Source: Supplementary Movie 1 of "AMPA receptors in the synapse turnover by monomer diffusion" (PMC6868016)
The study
AMPA-type glutamate receptors are channels built from four subunits (GluA1–4). The authors use single-molecule fluorescence imaging to examine how the subunits GluA1 and GluA2 are assembled and how they move in the plasma membrane of HEK293 cells and of cultured mouse hippocampal neurons.

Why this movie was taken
It is part of the basic description of GluA1 expressed alone. GluA1 carries an N-terminal ACP tag labelled with the dye ATTO594 at nearly 100% efficiency, and is expressed in HEK293 cells at 0.50 copies per µm². No agonist is mentioned for this movie. The single greyscale panel shows part of the plasma membrane by TIRF microscopy; each spot is one labelled GluA1 molecule or several too close to be resolved (within about 240 nm), and spot intensity reflects how many. Recorded at video rate (33 ms per frame), replayed 10-fold slowed; the file opens with a title card and playback frames are repeated. Yellow arrows were added by the authors to point out particular spots. Scale bar 1 µm. No clock is printed.

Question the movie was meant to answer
How do the GluA1 spots move and differ in brightness, and how do neighbouring spots behave relative to one another over time?

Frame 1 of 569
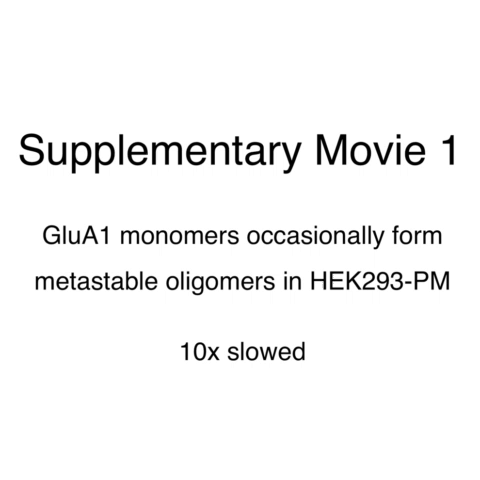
AMPA receptors carry most fast excitatory transmission in the brain. Each is a tetramer of GluA subunits, with large extracellular N-terminal and ligand-binding domains above a transmembrane pore. In the textbook account, N-terminal domains pair subunits into dimers in the endoplasmic reticulum, two dimers join, and the finished tetramer travels to the surface as a stable unit. That account predicts GluA1 spots at the plasma membrane that carry about four dyes and never come apart.

This experiment tests that prediction in HEK293 cells, which lack synapses and most neuronal scaffolds, so GluA1 must rely largely on its own contacts and whatever the host membrane supplies. Nearly every subunit carries one ATTO594, so spot brightness should report copy number, and 0.50 copies per µm² leaves molecules sparse enough to follow as they diffuse. Lasting co-diffusion would argue for binding; a brief overlap within about 240 nm could be a chance crossing, and a sudden dimming could be bleaching rather than dissociation.

No membrane is visible yet, so the receptors' state cannot be read. The opening card gives only the authors' claim, that GluA1 monomers occasionally form metastable oligomers, which the coming frames must support.

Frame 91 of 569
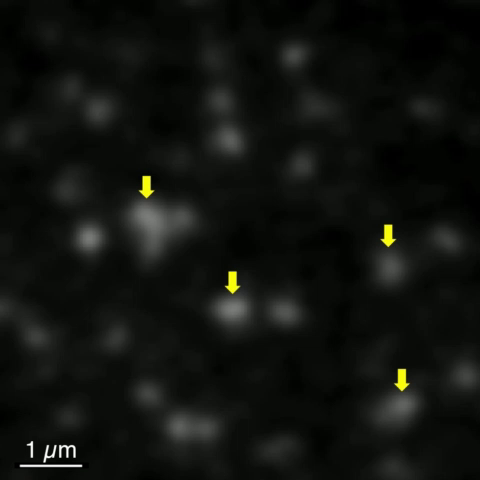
Much of the GluA1 on this HEK293 membrane seems to be spread out in very small units rather than packed into finished tetramers. About 30 spots occupy roughly 60 µm², and at 0.50 copies per µm² that area should hold about 30 subunits; if all were tetramers, only seven or eight spots would be expected. The estimate is rough, because the stated density may be an average and the faintest spots are hard to count.

Most spots are dim, with a few brighter ones that could hold more than one subunit, although uneven illumination, dye noise and motion within the 33 ms exposure also vary brightness. The arrowed three-lobed group is made of neighbours about 0.5 µm apart, many times the width of a receptor (10–20 nm), so its lobes are not bound in one complex. The arrowed spot with a shoulder may likewise be a pair meeting or parting. Whether any of them bind depends on whether they next move together.

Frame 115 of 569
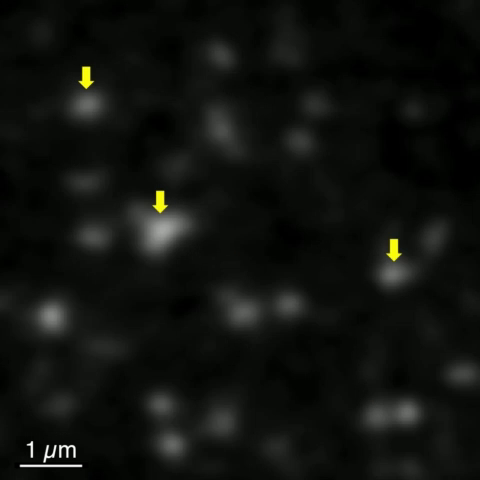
GluA1 units are diffusing fast enough to meet and part within roughly 70 ms, about two camera exposures once repeated playback frames are discounted. The three-lobed group first resolves into three separate spots, then draws into one brighter, compact patch with a faint remnant at its edge. Overlap of several labelled subunits explains that rise better than flicker in one dye. At upper left, two spots about 0.6 µm apart blend and become one compact spot, while the arrowed pair at right splits and overlaps again.

Other units move apart: the lower-right shouldered spot is now two spots about 0.5 µm apart, and a bottom pair has widened from about 0.4 to 0.9 µm. Steps of a few tenths of a micrometre suggest free diffusion, without firm anchoring. These separations argue against those pairs having been stable complexes, but the mergers last too briefly here to distinguish binding from chance overlap.

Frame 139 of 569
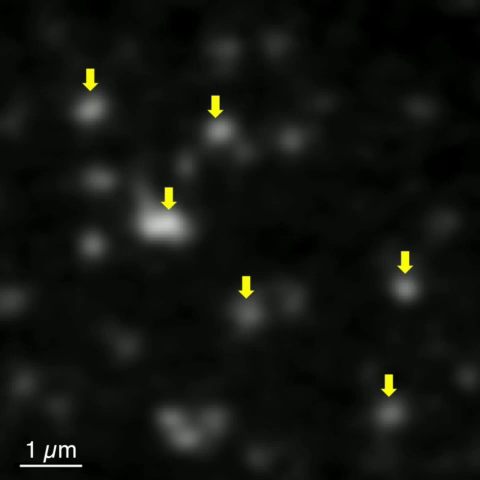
Some GluA1 units are now staying together for longer than one exposure, as transient binding would predict, while others are still meeting and parting. In about 70 ms, the central group has not dispersed: it brightens and shifts only slightly, but becomes a wide bar with a tail. That shape is too long for one compact complex, so at least two units probably lie side by side. The merged upper-left spot stays compact for this whole interval while drifting about 0.1 µm.

The lower-right pair, about 0.5 µm apart before, is replaced by one spot midway between, suggesting that the same two units met again. The new spot is not clearly brighter than one partner, however, so dimming or departure of the other remains possible. Three unarrowed units near the bottom also close in but stay resolved, as random diffusion alone could produce. Arrows therefore mark the authors' candidates for association, and two or three exposures of overlap still cannot prove binding.

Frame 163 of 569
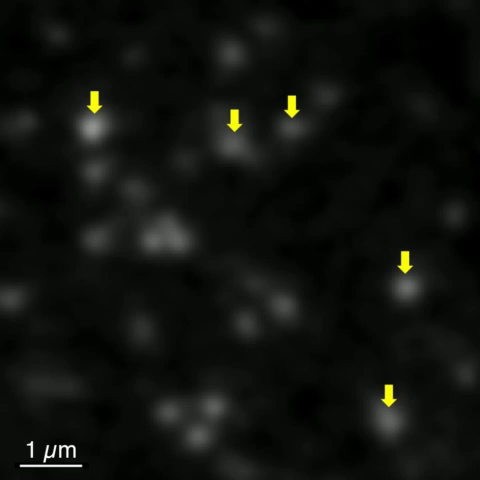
Dissociation is now visible: the bright central GluA1 group first releases its tail as a separate spot, stays compact for one more exposure, then opens into three dimmer lobes roughly 0.4 µm apart. Parting of units explains the new lobes, but only about three-fifths of the group's summed brightness remains in them and the released tail, so dye fluctuation, bleaching or an unseen departure must explain the rest. This supports the earlier inference of several units side by side, and their gathering lasted only about a tenth of a second. The arrowed spot at centre also splits into neighbours, and the authors' arrows leave both sites.

The merged upper-left spot behaves differently. It stays compact and fairly bright, near the level of two typical dim spots, while moving about 0.3 µm, so its units have probably travelled together for about five exposures, as expected of a bound complex. The two right-hand candidates also persist but barely move, which is weaker evidence. A newly arrowed spot is dim, so its gain of a partner is uncertain. Short-lived contacts fit these events better than finished tetramers, although chance crowding could still explain the central group.

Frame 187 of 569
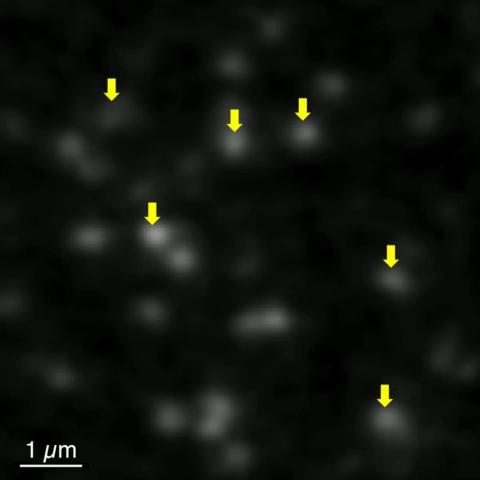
The GluA1 assembly at upper left, which had travelled as one unit for about five exposures, now comes apart, so it was a metastable complex at best. Within one exposure its bright compact spot is replaced by dimmer lobes forming an arc with the neighbour below. One exposure later these are a tilted pair and a faint, newly arrowed spot. Nearly all of the compact spot's brightness can be accounted for in the dimmer lobes, which favours dissociation over bleaching, although tracks crossing here blur which unit went where.

Meanwhile the central group reassembles in part: two of its three lobes fuse into one brighter, tightening spot, while the third stays resolved and ends nearly 0.6 µm away. Units that have just parted are still close, so two-dimensional diffusion alone would bring them back together, and membrane-skeleton corrals, if present, would probably help. Two unarrowed units lower down also draw to about 0.4 µm but stay resolved. The right-hand candidate dims as it moves about 0.25 µm; with no partner seen leaving, bleaching is possible.

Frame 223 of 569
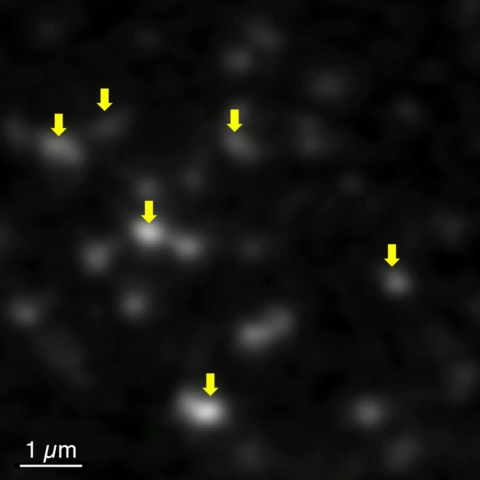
GluA1 units are re-forming compact groups at some sites while coming apart at others, so assembly looks like a reversible exchange on this membrane. At the bottom, two touching lobes fuse into one spot, and over about three exposures (roughly 100 ms) it becomes one of the brightest in view. A neighbour draws in as a shoulder, so three or more subunits probably meet here, though the shoulder means not all are in one complex. The central spot brightens again and stays compact and nearly still, while its former third lobe remains about 0.6 µm away. At upper left, the tilted pair from the earlier break-up closes into one elongated, newly arrowed spot, consistent with rebinding or mere proximity.

The lower-right spot meanwhile splits, ending as two units about 0.8 µm apart. The far-right candidate dims, then brightens again, so lasting bleaching, raised earlier, is less likely there than fluctuation, unless another unit joined it.

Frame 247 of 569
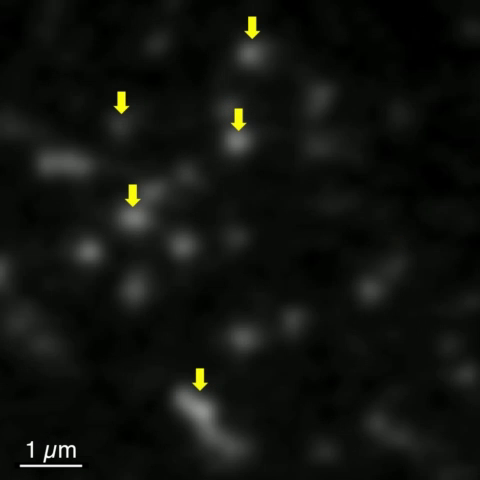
Several GluA1 groups come apart within about two exposures (roughly 70 ms) while another pair meets, so exchange continues and no group seen so far is permanent. The bright bottom group loosens first into two lobes, then into a chain about 1.4 µm long. That is far too long for one complex, so at least three units are probably moving apart. At upper left, the re-formed pair tightens and brightens for one exposure before stretching into a dimmer bar and losing its arrow; separation is likely, though movement during the exposure could add to the length.

The far-right candidate elongates, then splits into two unequal spots about 0.5 µm apart, so its earlier brightening may have been a second unit joining rather than the fluctuation I favoured. At the top, two units about 0.6 µm apart fuse into one newly arrowed spot. The central spot dims as it shifts about 0.3 µm without clearly releasing a partner, so bleaching or dye fluctuation remains possible there.

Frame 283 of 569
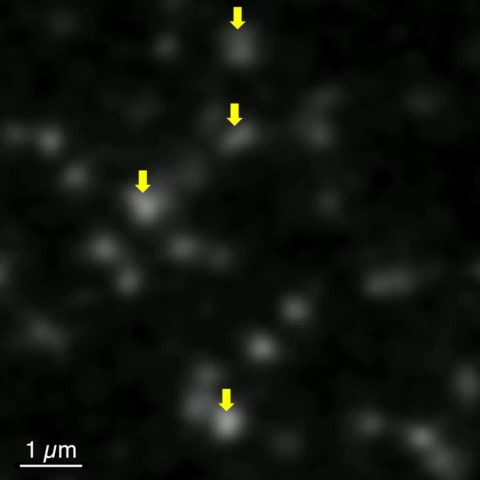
The bottom GluA1 group exchanges members instead of dispersing. Over about three exposures (roughly 100 ms) its long chain shortens into a bar and its lower end brightens into a compact spot, while the trailing part resolves into two dimmer units about 0.5 and 0.8 µm away. The group's summed brightness stays almost constant throughout, so signal is probably being redistributed among the same units. That revises my reading of the chain as units simply moving apart: some probably regathered at the lower end, though chance overlap could also make that spot bright.

At upper left, the elongated pair becomes two spots about 0.7 µm apart, confirming its separation. Below it, the arrowed central spot brightens a little while drifting about 0.3 µm as its close neighbour disappears as a separate spot, consistent with the two joining. The newly met top pair elongates but does not resolve into two, so its association may be loosening. Two unarrowed units right of centre stay about 0.8 µm apart without merging, so being neighbours does not always lead to contact.

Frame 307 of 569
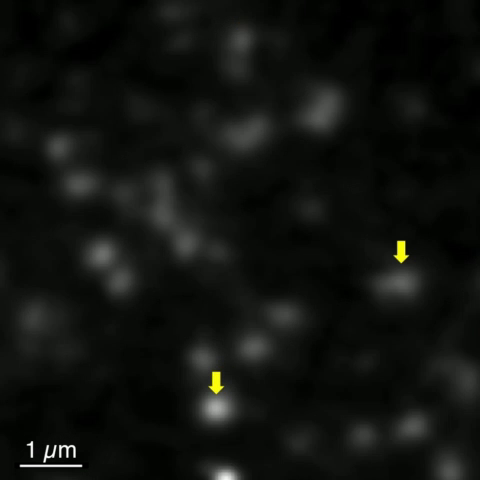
The bottom GluA1 group completes an encounter, but its brightness does not add up as a full merger would predict. Within two exposures (about 70 ms), the bright spot and its nearer dim neighbour first join in a curved bar, then contract to one compact spot midway between their former positions. That spot is hardly brighter than the bright partner was alone, and about a quarter of the bar's summed signal is missing, so dye fluctuation, quenching or loss of a unit may accompany the meeting. The second neighbour stays separate about 0.8 µm away, and one exposure of compactness does not yet show binding.

Two long-followed groups loosen. The central group, under an arrow for about ten exposures (0.33 s), dims and spreads into several lobes. The arrowed spot above and to its right, followed for about fourteen (0.46 s) and almost still for most of them, stretches into a Y among fainter neighbours; holding so still, it never showed co-diffusion. The top pair also resolves into two units about 0.4 µm apart. At far right, two overlapping lobes draw together unequally and gain an arrow, while an unarrowed upper-right pair blends into a brighter patch. A very bright spot appears at the lower edge; it probably diffused in, although delivery by a vesicle cannot be excluded.

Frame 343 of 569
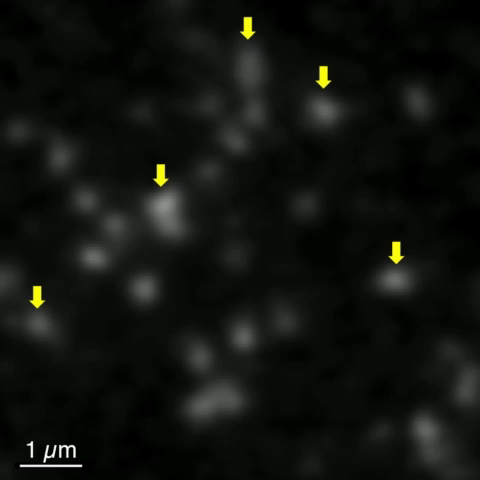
The bottom GluA1 group proves short-lived. It stays compact and bright for about two exposures, broadening slightly, then opens into two dimmer lobes about 0.5 µm apart that still touch one exposure later. The signal splits rather than simply vanishing, so dissociation explains it better than bleaching, though the lobes may meet again.

As that group parts, others form. At mid-left the loose chain contracts into one bright, arrowed spot, then draws in its lower neighbour as a shoulder. Three or more subunits are probably gathered there, not all in one complex. The top pair re-fuses for one exposure, then stretches and dims, and two faint units at lower left blend into one arrowed spot. The upper-right and far-right spots stay in place but dim and recover, so brightness in single exposures is a poor copy count.

Two unarrowed units left of centre drift from 0.5 to nearly 1 µm apart, as independent diffusion predicts. The very bright edge spot disappears within one exposure, probably by leaving the field.

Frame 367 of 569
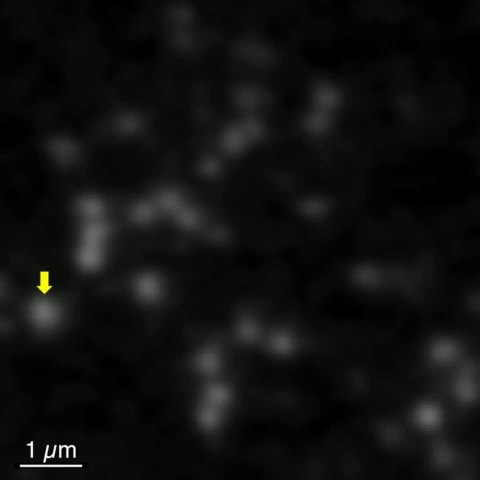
Dissociation dominates this interval: within two exposures (about 70 ms) three arrowed GluA1 groups open up. The bright mid-left group splits into two dimmer lobes, then a chain of three with a faint tail. The upper-right spot stays compact for one exposure, then becomes two units about 0.45 µm apart, and the far-right spot divides before one half fades to a smear. The lost brightness mostly reappears as separate lobes, so parting explains it better than bleaching. By contrast, the unarrowed unit near the upper-right edge vanishes without visible fragments, so it may have bleached, blinked or moved away.

The lower-left spot instead brightens and rounds up while drifting about 0.2 µm. Having stayed together for four exposures, its two units are now a better candidate for a bound complex. The bottom pair reorients but does not fuse, and three unarrowed units left of centre line up about 0.4 µm apart, close neighbours rather than one complex.

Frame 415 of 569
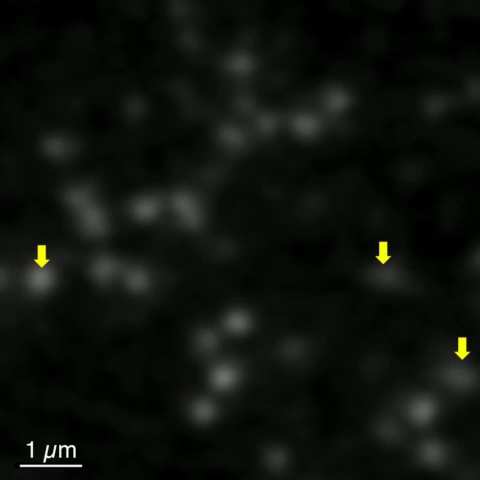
One lower-left GluA1 group keeps travelling together while most others in view form and part within a few exposures. Its units stay together throughout while drifting another 0.5 µm, so by now they have probably co-diffused for about eight exposures. Chance overlap is therefore unlikely, and binding is the better reading. The spot's peak dims and recovers along the way, but its summed signal stays near that of two typical dim spots, as a travelling pair would predict.

The bottom pair fuses into one bright spot, stretches on the next exposure and reopens to about 0.65 µm. At mid-left, the chain's upper two units fuse brightly for one exposure, then part. The released third unit drifts to within about 0.6 µm of a different neighbour without fusing. The four-unit chain beside them condenses into two arrowed spots, which blend into a bar and separate again, so units probably regroup as loose neighbours.

The newly arrowed lower-right spot gathers two neighbours but is dimmer than either was, leaving its copy number uncertain.

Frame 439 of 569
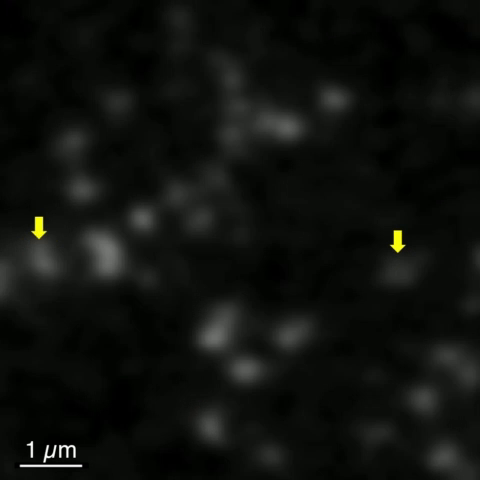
GluA1 units are changing partners here, which loose, reversible contacts would allow and a fixed tetramer would not. At mid-left, the lower of two overlapping units appears to leave its neighbour, move about 0.3 µm toward a unit from the pair below, and merge with it into a bright curved bar within two exposures (about 70 ms). That unit's former partner is left as a faint spot. Crossing tracks make these identities probable rather than certain, and a bar about 0.6 µm long is too extended for one compact complex.

Elsewhere, a briefly brighter arrowed spot opens into two dim lobes, and the lower-right one splits into units about 0.5 µm apart, suggesting it held two despite being dim. The bottom pair widens to about 1.1 µm, while the two units above it fuse into an elongated patch. The long-lived lower-left spot persists, but dims and stretches, perhaps loosening. One upper unit nearly vanishes for one exposure and then recovers in place, consistent with dye blinking.

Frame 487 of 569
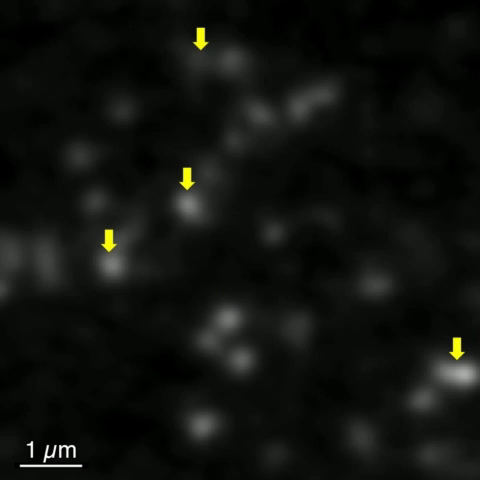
The same two GluA1 units now hover close together for four exposures (about 130 ms), drawing in, opening, drawing in again and opening, as weak, reversible contact would allow. The arrowed pair below centre tightens, reopens into two lobes, tightens again, then separates by about 0.5 µm, while its summed brightness stays steady. Bleaching therefore cannot explain the changes. Even at its tightest the pair remains elongated, as if the units were still about 0.3 µm apart, so actual contact is not shown and two slowly diffusing neighbours could do the same.

Near the centre, two dim units join into one arrowed spot that stays compact throughout but barely moves, so co-diffusion is untested. The curved mid-left bar first opens, then tightens into one spot. Higher up, the middle of three unarrowed units shifts from its left neighbour to its right, a probable partner change.

The long-lived lower-left spot recovered its compactness for two exposures, so last time's stretching was not final, but it then elongates, dims and loses its arrow. Its roughly 0.4 s together, over about 1 µm of travel, suggests a metastable complex. At the right edge, neighbours overlap in a very bright bar, still too long for one complex.

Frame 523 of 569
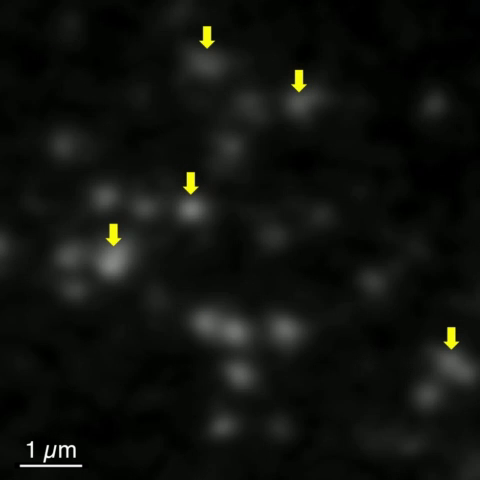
Some GluA1 units keep approaching their former neighbours in this interval of three exposures (about 100 ms), while one small group simply persists. At mid-left, the compact spot opens into two touching lobes, then closes again into a bright, broader spot that stays together to the last exposure. It remains wide enough for two units about 0.3–0.4 µm apart. A second closing at one site suits weak, reversible contact, but two slowly diffusing neighbours could also overlap again without binding.

The central spot stays compact and about equally bright, for roughly seven exposures in all. Having hardly moved, it could be a bound pair held in place or two units confined together, so co-diffusion remains untested.

Below centre, two units stay touching about 0.5 µm apart without fusing, so proximity alone does not produce a compact complex. The upper-right pair draws into one dimmer spot with a shoulder, and the top pair blends faintly; neither gains the brightness expected of two summed dyes. The right-edge bar abruptly dims with no visible fragment, so bleaching or exit from the field is likelier than dissociation within view.

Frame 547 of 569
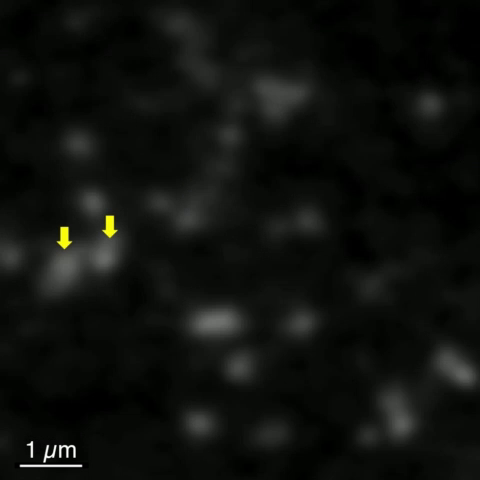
The longer-lived central GluA1 group loosens while a new pair meets at mid-left, so even the steadier associations look metastable. Within one exposure (33 ms) the central spot dims and stretches, and by the next it is a faint spot with a diffuse smear and no arrow. Separation of its units is likely, but the released signal never resolves into a clear partner, so one dye bleaching while the remaining unit moves is also possible.

At mid-left, the two dim neighbours of the bright spot blend into one brighter, elongated, newly arrowed patch, probably still two units side by side. The bright spot itself stays together but dims, without visibly releasing a unit.

The top pair reopens into lobes about 0.4 µm apart, then spreads into a faint chain. Below centre, the touching pair parts slightly, then joins in a bar about 0.8 µm long, and an upper-right neighbour merges into a triangular patch. Both are too extended for one complex, and neither is arrowed.

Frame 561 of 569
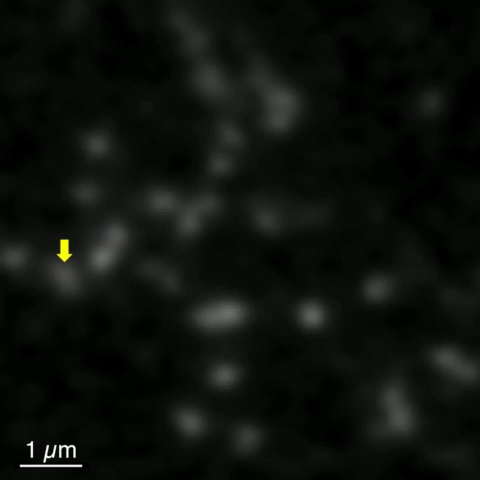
The mid-left GluA1 group that had closed for a second time now comes apart, after roughly 0.1 s together. In a single exposure (33 ms) its bright spot opens into two touching lobes about 0.5 µm apart and loses its arrow. Its earlier dimming was therefore not simply loss of a dye: at least two units were still present. The newly met pair beside it keeps its arrow but shrinks to a dim spot without a clear fragment, so bleaching, blinking or fast escape of one unit are all possible.

Left of centre, the smear beside a dim spot sharpens into a second lobe. If this is the remnant of the longer-lived central group, dissociation now looks likelier there than bleaching. The bar below centre stays extended, as neighbours rather than one complex.

Across the movie, repeated meeting, parting and partner change fit small GluA1 units in brief, reversible contact better than permanent tetramers, although individual encounters could still be chance.

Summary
GluA1 subunits can assemble into tetrameric channels, but in this HEK293 membrane they appear mainly as dim, dispersed, mobile units that meet, stay together briefly and part. About 30 spots in roughly 60 µm² match the stated subunit density better than ready-made tetramers would. The recording covers about 1.3 s; times run from its early frames. A merged upper-left spot travelled as one unit for about five exposures, then broke into dimmer lobes by about 0.26 s (frame 187). The bottom group exchanged members, became compact at about 0.6 s (307), and opened by 0.7 s (343). Two long-followed groups, one central and one to its upper right, loosened by 0.6 s (307). A lower-left pair was the longest-lasting one that clearly travelled, about 0.4 s over 1 µm, and loosened by about 1.1 s (487). Units also appeared to change partners (439) or hover near former ones (487, 523). At the end (561), a re-formed mid-left group opened again. Weak, reversible contacts between diffusing units probably explain this, with chance crossings mixed in.

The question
Partly answered. Isolated GluA1 spots typically shift about 0.1 µm between exposures, sometimes 0.3 µm, although some barely move. Most are dim. Some merged spots are about twice as bright as a typical single one, but flicker and blur prevent a firm copy number. Most arrowed associations last only about two exposures; five of the sites are arrowed for eight to fourteen (0.26–0.46 s). Randomly diffusing, non-binding points at this density and a similar speed should give about one overlap in any exposure and at most about one episode of eight exposures in the whole movie, so the long ones probably exceed chance, though the arrows are the authors' selection. Summed brightness is nearly kept when groups open at 187, 343 and 561, favouring separation over bleaching; at 163 only about three-fifths is kept. The field as a whole does not fade. The best evidence for binding is co-diffusion at upper left (139–163) and lower left (343–415). This supports metastable oligomers, probably often pairs, but uncertain identities leave their lifetimes and stoichiometry unmeasured.

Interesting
First, a spot toward the far right stays within about 0.7 µm through nearly the whole movie (seen at 163, 307, 439, 561), while the lower-left pair travelled 1 µm in a third of that time. A membrane-skeleton corral or anchoring could hold it, but replacement by another unit is possible. Confidence is low to moderate. Faster tracking before and after mild actin disruption would test this.

Second, these groups open within half a second, yet purified GluA1 N-terminal domain dimers dissociate slowly, at about 3×10⁻⁴ per second, and also form slowly (PMC5665649). The contacts here are therefore probably not mature N-terminal dimers; they may be looser encounters through other domains, contacts weakened by the N-terminal tag, or neighbours confined together (487, 523). Confidence is moderate for the mismatch, low for any cause. Two-colour tracking of GluA1 with and without its N-terminal domain, beside a non-associating membrane protein, would test it.

Third, some merged spots are no brighter than their parts (307, 415, 523). Dye quenching within close complexes, blinking, motion blur or movement away from the coverslip could each explain this. Confidence in any one cause is low. Another dye, sparse labelling and stepwise bleaching in fixed cells could separate them.

